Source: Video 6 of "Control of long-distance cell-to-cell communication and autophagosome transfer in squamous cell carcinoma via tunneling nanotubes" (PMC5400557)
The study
The authors examine tunneling nanotubes (TnTs), thin membrane bridges between distant cells, in cultured human head and neck squamous cell carcinoma lines. They ask how TnTs form and what they may carry.

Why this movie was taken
It is part of a test of polymeric nanoparticles as possible drug carriers. Live SCC38 cells were incubated for 30 min before recording with inert nanoparticles about 142 nm across, loaded with Rhodamine 6G. Single panel: transmitted light (grey) shows the cells; red is presumably the rhodamine signal of the nanoparticles. The long thin line joining two cells near the centre is presumably the TnT. No drug treatment or genetic change is stated. The supplement gives one image every 2 min for 28 min; no clock is printed, so the exact time span of this file is unsure. Scale bar 10 µm.

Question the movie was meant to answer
Where is the nanoparticle signal in cells joined by a TnT, and does its position change over time?

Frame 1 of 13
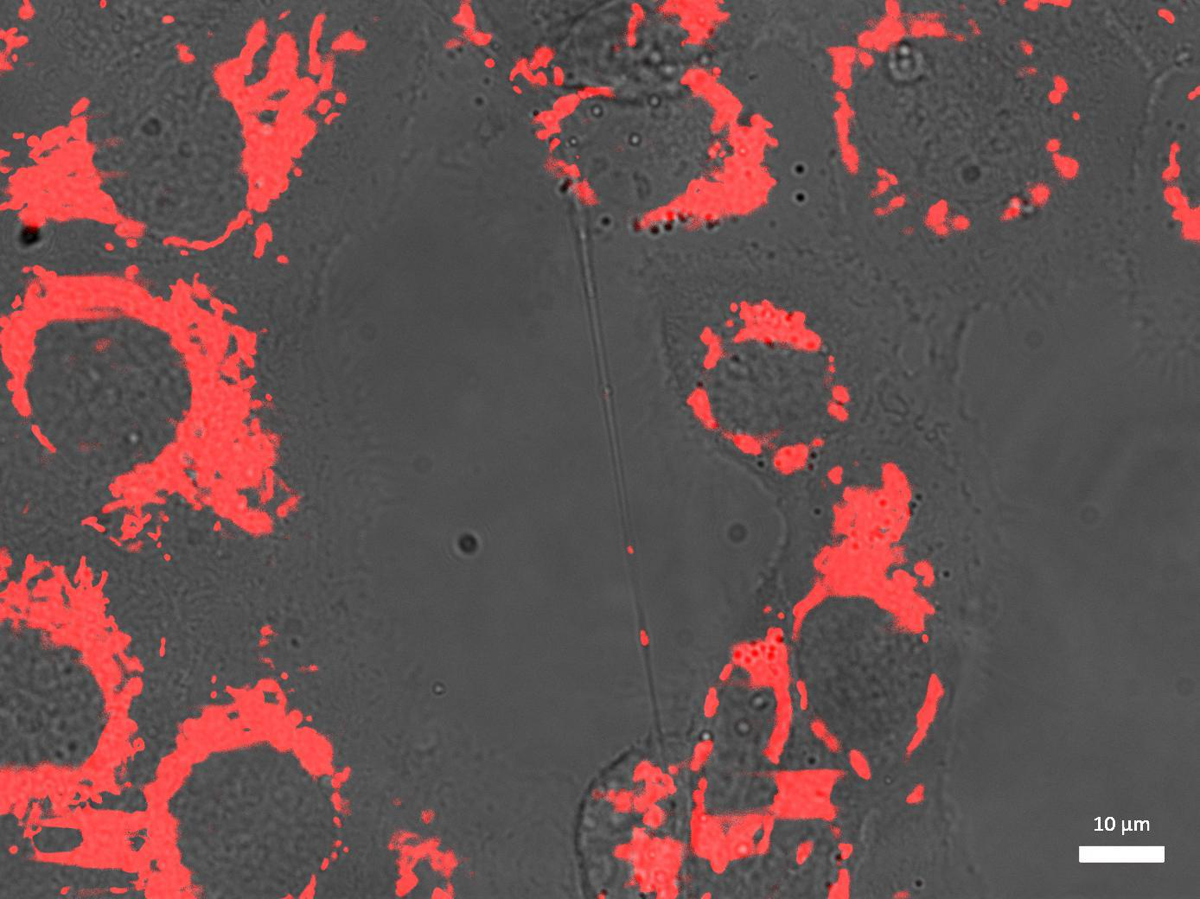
These are squamous carcinoma cells (SCC38) spread flat on the culture surface, some separated by bare gaps, with a tunneling nanotube apparently bridging one gap. In laryngeal squamous carcinoma such tubes are membrane sleeves held free of the substrate, cored by actin alone or actin with microtubules, and cargo has been seen moving inside them or along their outer surface [PMC4063716]. The experiment asks whether nanoparticles taken up by one cell can enter this route and move along it.

After 30 minutes of loading, the cells have already accumulated rhodamine signal around their nuclei, while the nuclei and thin outer lamellae stay largely free of it. Particles of 142 nm would normally enter by endocytosis and gather near the nucleus in endosomes and lysosomes. Yet in several cells the signal forms short, worm-like threads at the edge of the mass, resembling mitochondria. Rhodamine 6G is a lipophilic cation that mitochondria take up, so some dye may have leaked from its carrier; this frame cannot separate the two. The display is saturated, so amounts cannot be compared.

The nanotube runs straight for roughly 65 µm, suggesting tension. It carries two distinct labelled spots nearer its lower cell and a third, very faint one farther up, beside a small refractile body. Cargo is therefore already in or on the tube, but its origin and direction remain unknown.

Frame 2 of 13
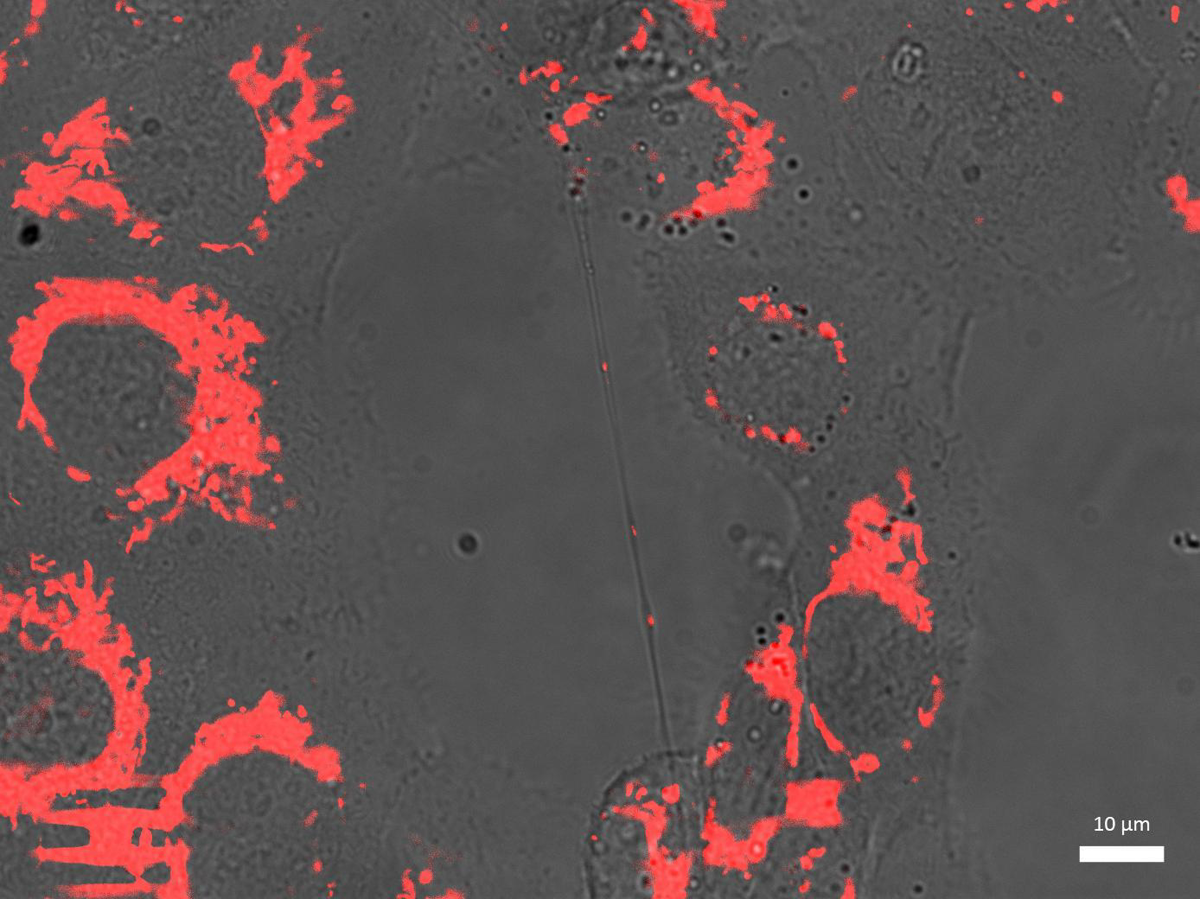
The nanotube is carrying its cargo toward the upper cell. All three labelled spots lie about 2-3 µm closer to that cell and keep nearly the same spacing; the faint leading one is now clearer. If frames are 2 min apart, net speed is only 1-1.5 µm per minute. Microtubule motors in other cells typically move at tens of µm per minute during runs. The shared, slow shift therefore probably reflects the tube's membrane or actin core sliding as a unit, perhaps drawn into the upper cell, although pauses between motor runs could also give this average. The lower cell's edge, where the tube is anchored, has drawn back about 2 µm the opposite way, so the cargo is not simply following that cell. Nothing has visibly been delivered.

Perinuclear signal has fallen in many cells, almost vanishing in the upper-right one. Dark granules around some nuclei have sharpened, so a focus shift probably contributes, along with bleaching; dye loss or mitochondrial depolarisation remains possible.

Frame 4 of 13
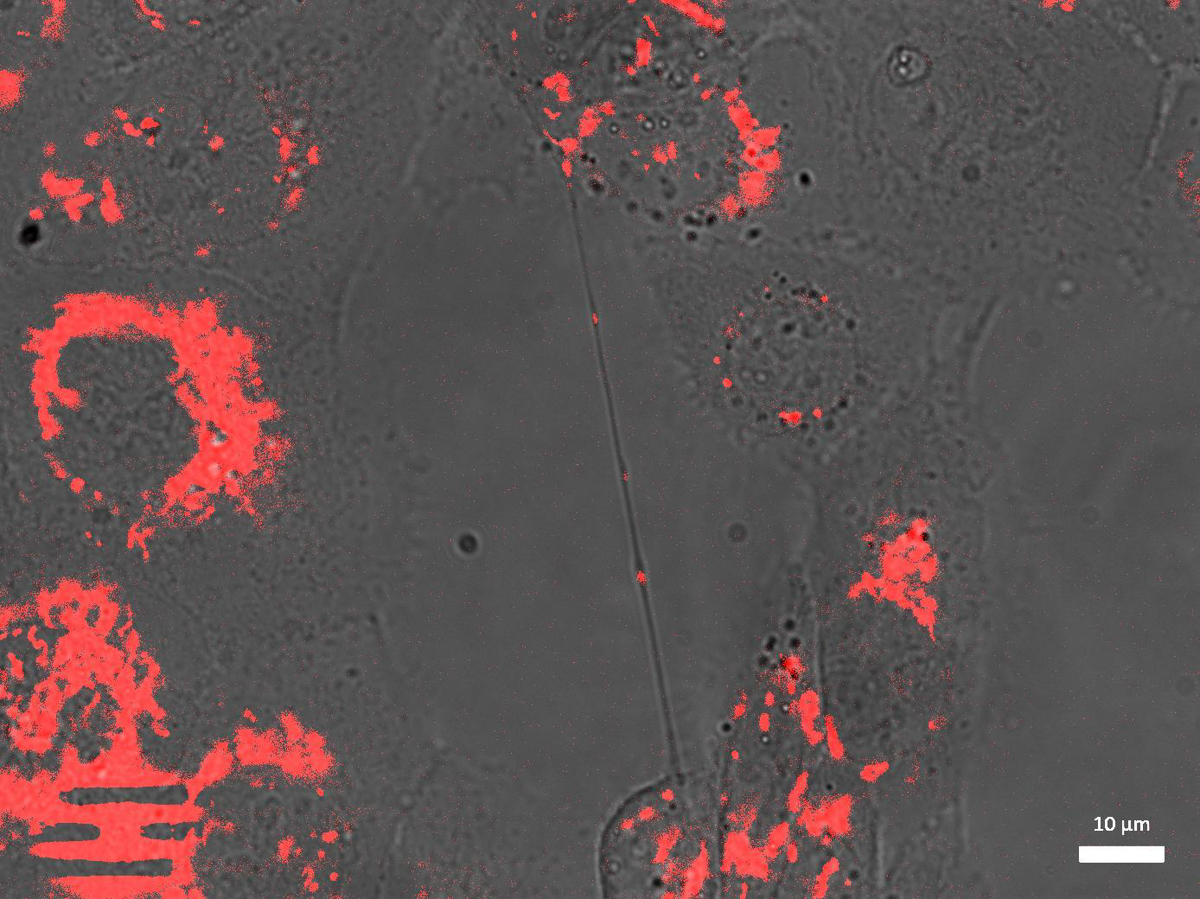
The nanotube keeps conveying its cargo toward the upper cell: the three labelled spots have moved another 5-6.5 µm, still about 1.5 µm per minute if frames are 2 min apart. Meanwhile the lower cell's edge has drawn back about another 3 µm, so its pull cannot explain the cargo's direction. Tube membrane or its core may be fed in below and taken up above, carrying the spots as a train. However, the middle spot has gained about 1.4 µm on the lowest one, mostly in the second step, which argues against strictly rigid sliding. A slight swelling of the tube at the lowest spot suggests enclosed cargo, probably a vesicle. None has reached the upper cell.

In the upper-left and lower-right cells, perinuclear networks have broken into isolated patches. Mitochondrial fragmentation or depolarisation from dye and light is possible, but bleaching could leave only the brightest pieces visible, and the increased speckle makes intensities unreliable.

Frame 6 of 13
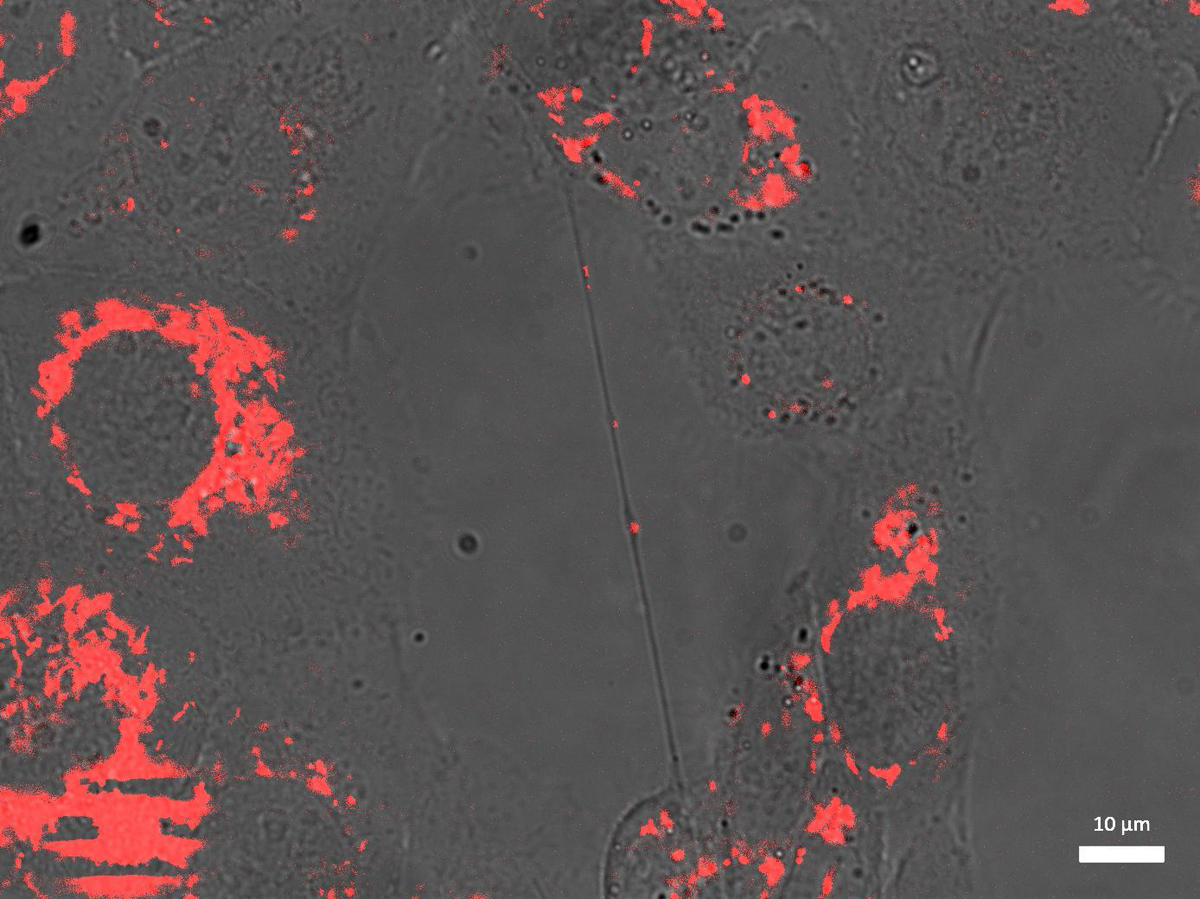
The nanotube keeps moving its cargo toward the upper cell at the same slow pace, and a new body joins from the other end. All three labelled spots advance about 5-6 µm, still roughly 1.5 µm per minute if frames are 2 min apart. The middle spot keeps the lead it gained on the lowest, about 12 µm, so the two now travel together without closing up again. Meanwhile a small, dark, unlabelled swelling separates from the tube's base at the lower cell and moves about 1.5 µm up the tube. It probably is a vesicle entering from that cell, although a membrane bulge would look alike. Sustained, shared motion without visible pauses favours a membrane or cytoskeletal core sliding through the tube over independent motor runs, although sampling is sparse. The leading spot, still roughly 11 µm from the upper cell, now looks double, perhaps two adjacent vesicles. The lower cell's edge has withdrawn another 1-2 µm.

In the lower-right cell, perinuclear signal reappears around the nucleus, while the upper-left cell loses more. Bleaching or lasting mitochondrial depolarisation cannot explain that recovery; organelles shifting through the focal plane probably contribute. Neither pattern traces to delivery through the tube.

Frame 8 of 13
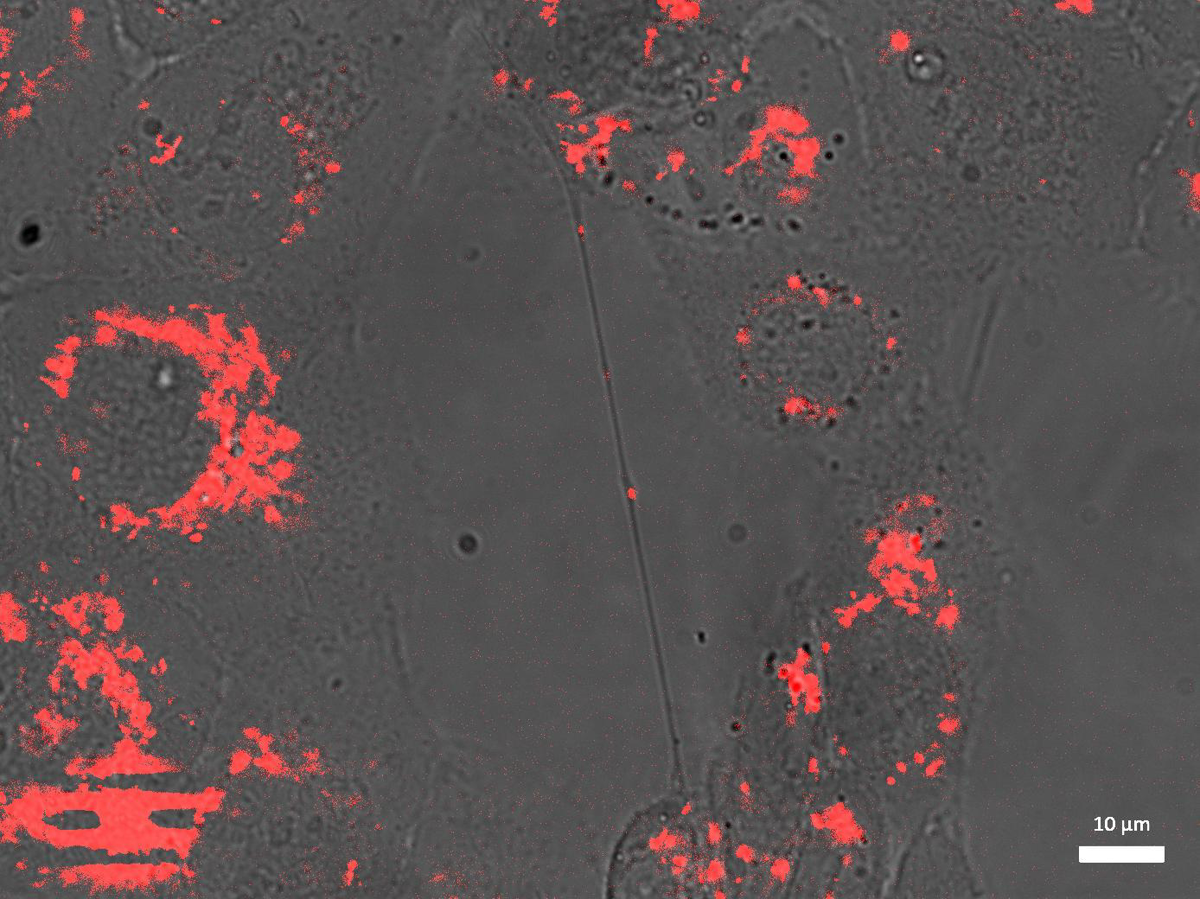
The nanotube still carries its cargo toward the upper cell, and the labelled spots again move unequally. The middle and leading spots advance about 5-6 µm and the lowest only about 4 µm, mostly because it slows in the first step, so its gap to the middle spot widens by nearly 2 µm. This second widening makes a rigidly sliding core unlikely. A tube that stretches as it flows, or separate vesicles pausing independently on slow tracks, would fit better. The unlabelled swelling near the lower cell rises only about 2 µm, half the lowest spot's advance. The tube stays swollen at the lowest spot, consistent with enclosed cargo.

The leading spot, compact again, is about 6 µm from the upper cell body, and nothing has visibly been delivered. The tube now curves along that cell's margin, so its anchorage may lie farther on. The lower cell's edge barely moves, yet cargo continues, so transport does not need its withdrawal.

Perinuclear signal returns in the upper-left and upper-right cells but opens up along one side of the left cell's nucleus, favouring organelle movement or focus over lasting dye loss.

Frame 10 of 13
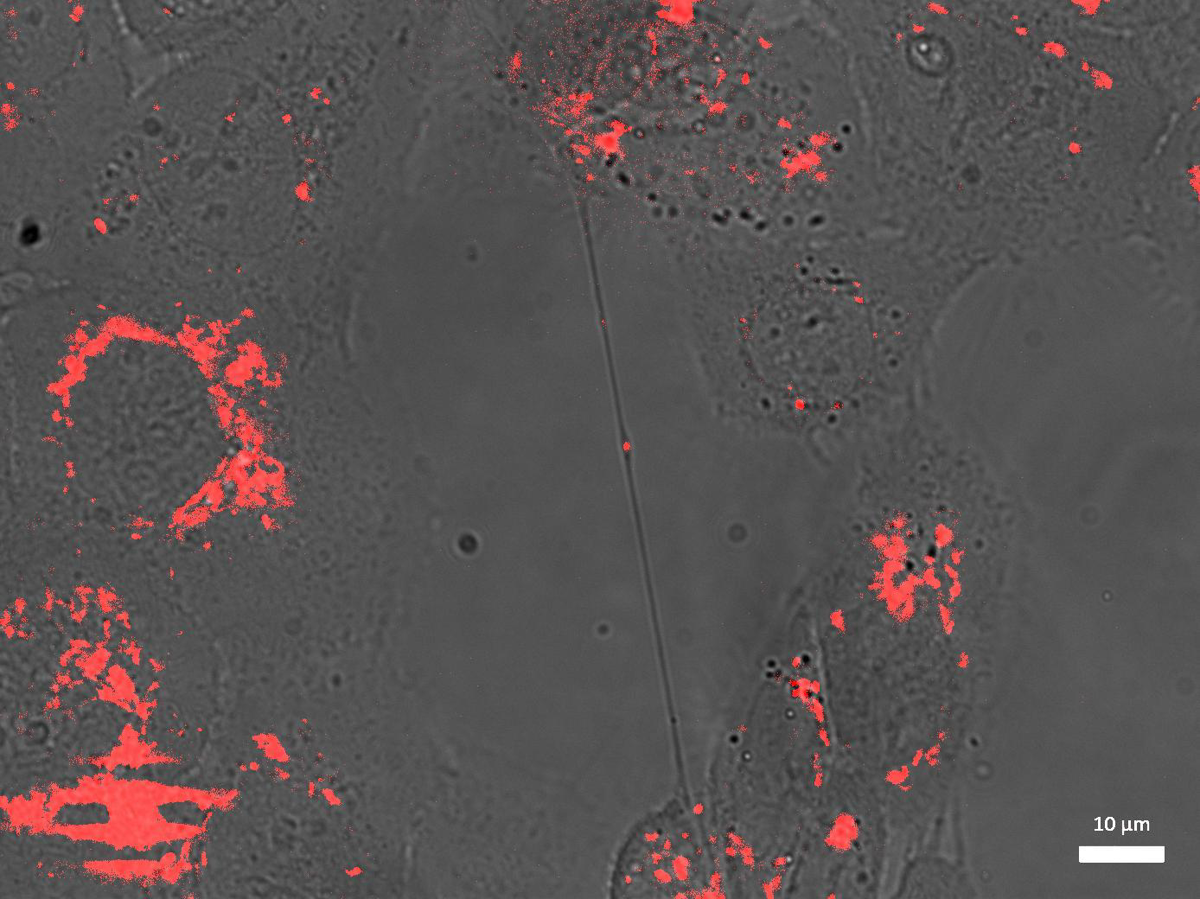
The nanotube has apparently brought its leading cargo to the upper cell. At its earlier pace the spot would have reached that cell's margin by now; it first fades on the tube and can then no longer be separated from the cell's own labelled organelles. Arrival is therefore likely, but entry into the cytoplasm is not shown.

The middle spot advances about 6 µm and the lowest about 5.5 µm, so the lowest has nearly regained its pace. The unlabelled swelling close to the lower cell still creeps upward, but only about 2.5 µm. Slower movement near the lower cell would fit membrane or core stretching as it is drawn upward; separately driven vesicles remain possible. A labelled spot at the tube's base stays in the lower cell, so no new labelled cargo is seen entering.

In the upper cell, compact signal breaks into fine speckle, while the cell right of the tube loses most of its signal. Organelle rearrangement, focus and noise cannot be separated here.

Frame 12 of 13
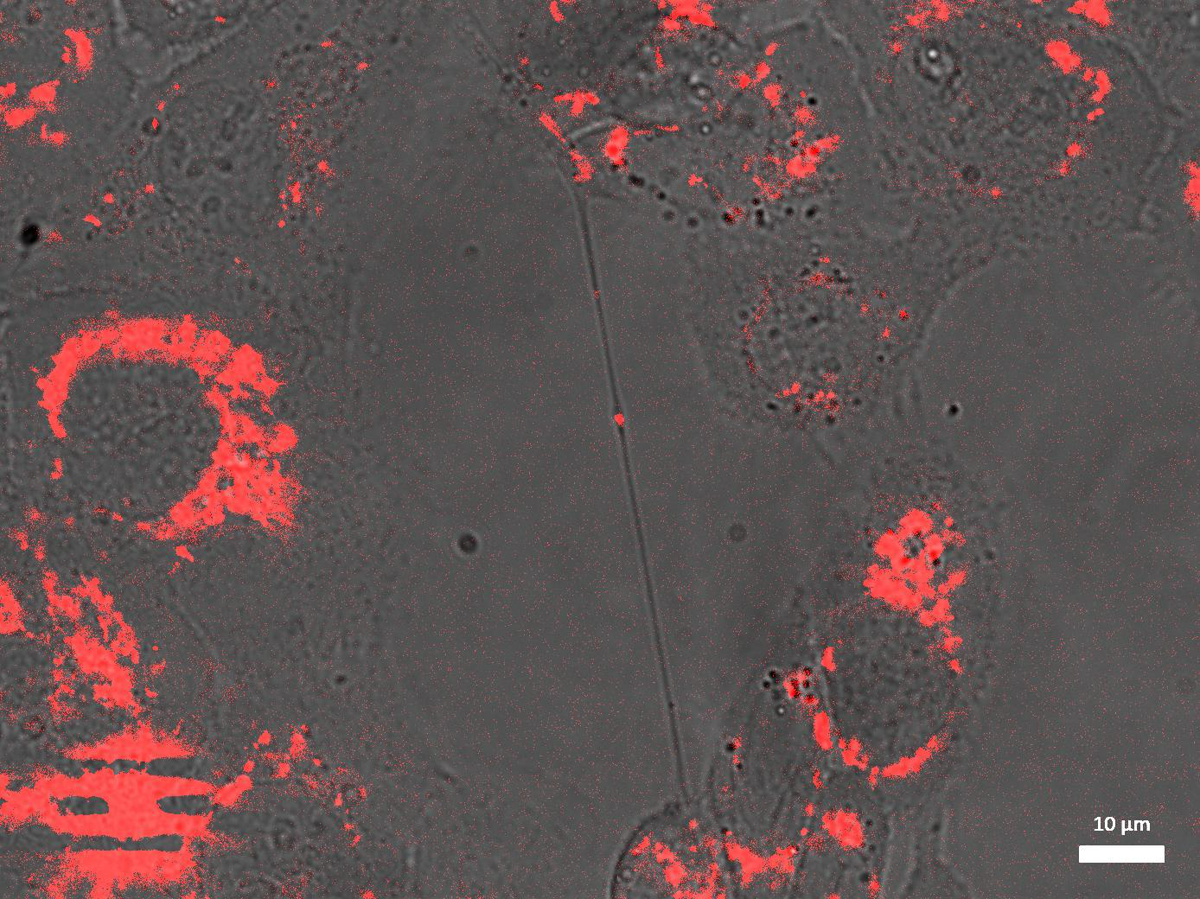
The nanotube still carries its two remaining labelled spots toward the upper cell, but transport has slowed by almost half. Both advance only about 3 µm and keep their spacing, at roughly 0.8 µm per minute if frames are 2 min apart. The unlabelled swelling near the lower cell also slows, to under 2 µm. Independently driven vesicles would not be expected to slow together, whereas virus particles riding actin flow along a single filopodium do change speed together [PMC2518865]. A membrane or core with one shared driver therefore gains support; a common change in motor activity remains possible, and frames spaced less than 2 min apart would look the same. Nothing in the scene shows what would have weakened the driver.

The middle spot remains about 11 µm from the upper cell. Labelled bodies line that cell's margin where the tube joins, but the delivered cargo cannot be identified among them. No new spot leaves the lower cell.

Perinuclear signal strengthens in most cells, including the one right of the tube, so its earlier loss was not lasting. Because speckle also rises over cell-free gaps, brighter detection or display probably contributes; fresh uptake is not shown.

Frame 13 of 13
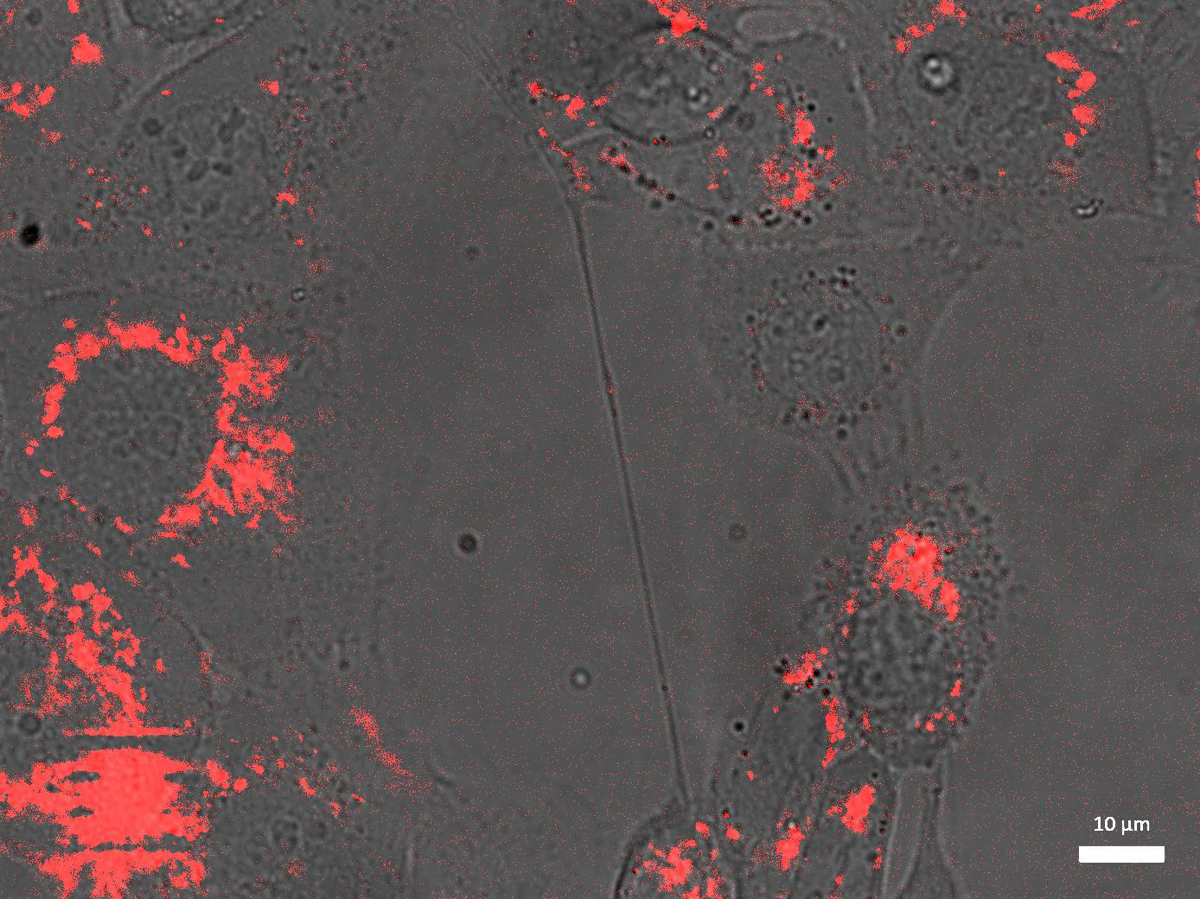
The nanotube still moves material toward the upper cell, but its labelled spots can hardly be followed. The slight swelling that carried the lowest spot is about 4 µm farther up, now with only a trace of label, and the unlabelled swelling near the lower cell advances about 2 µm. Both roughly double their pace of the preceding interval, so the slowdown was temporary or reflects uneven frame timing. Their shared acceleration still fits a stretching membrane or core, though common motor regulation is possible.

The middle spot is no longer distinguishable. It should still be short of the upper cell, so its disappearance does not show delivery. Perinuclear signal also drops in most cells, almost vanishing right of the tube as surrounding granules sharpen, so focus or detection probably contributes more than cargo release.

The movie therefore supports slow, one-way transport, entry of one unlabelled body from the lower cell's end, and probable arrival of one labelled spot. It shows neither loading of labelled cargo nor its uptake, nor whether the label marks intact particles.

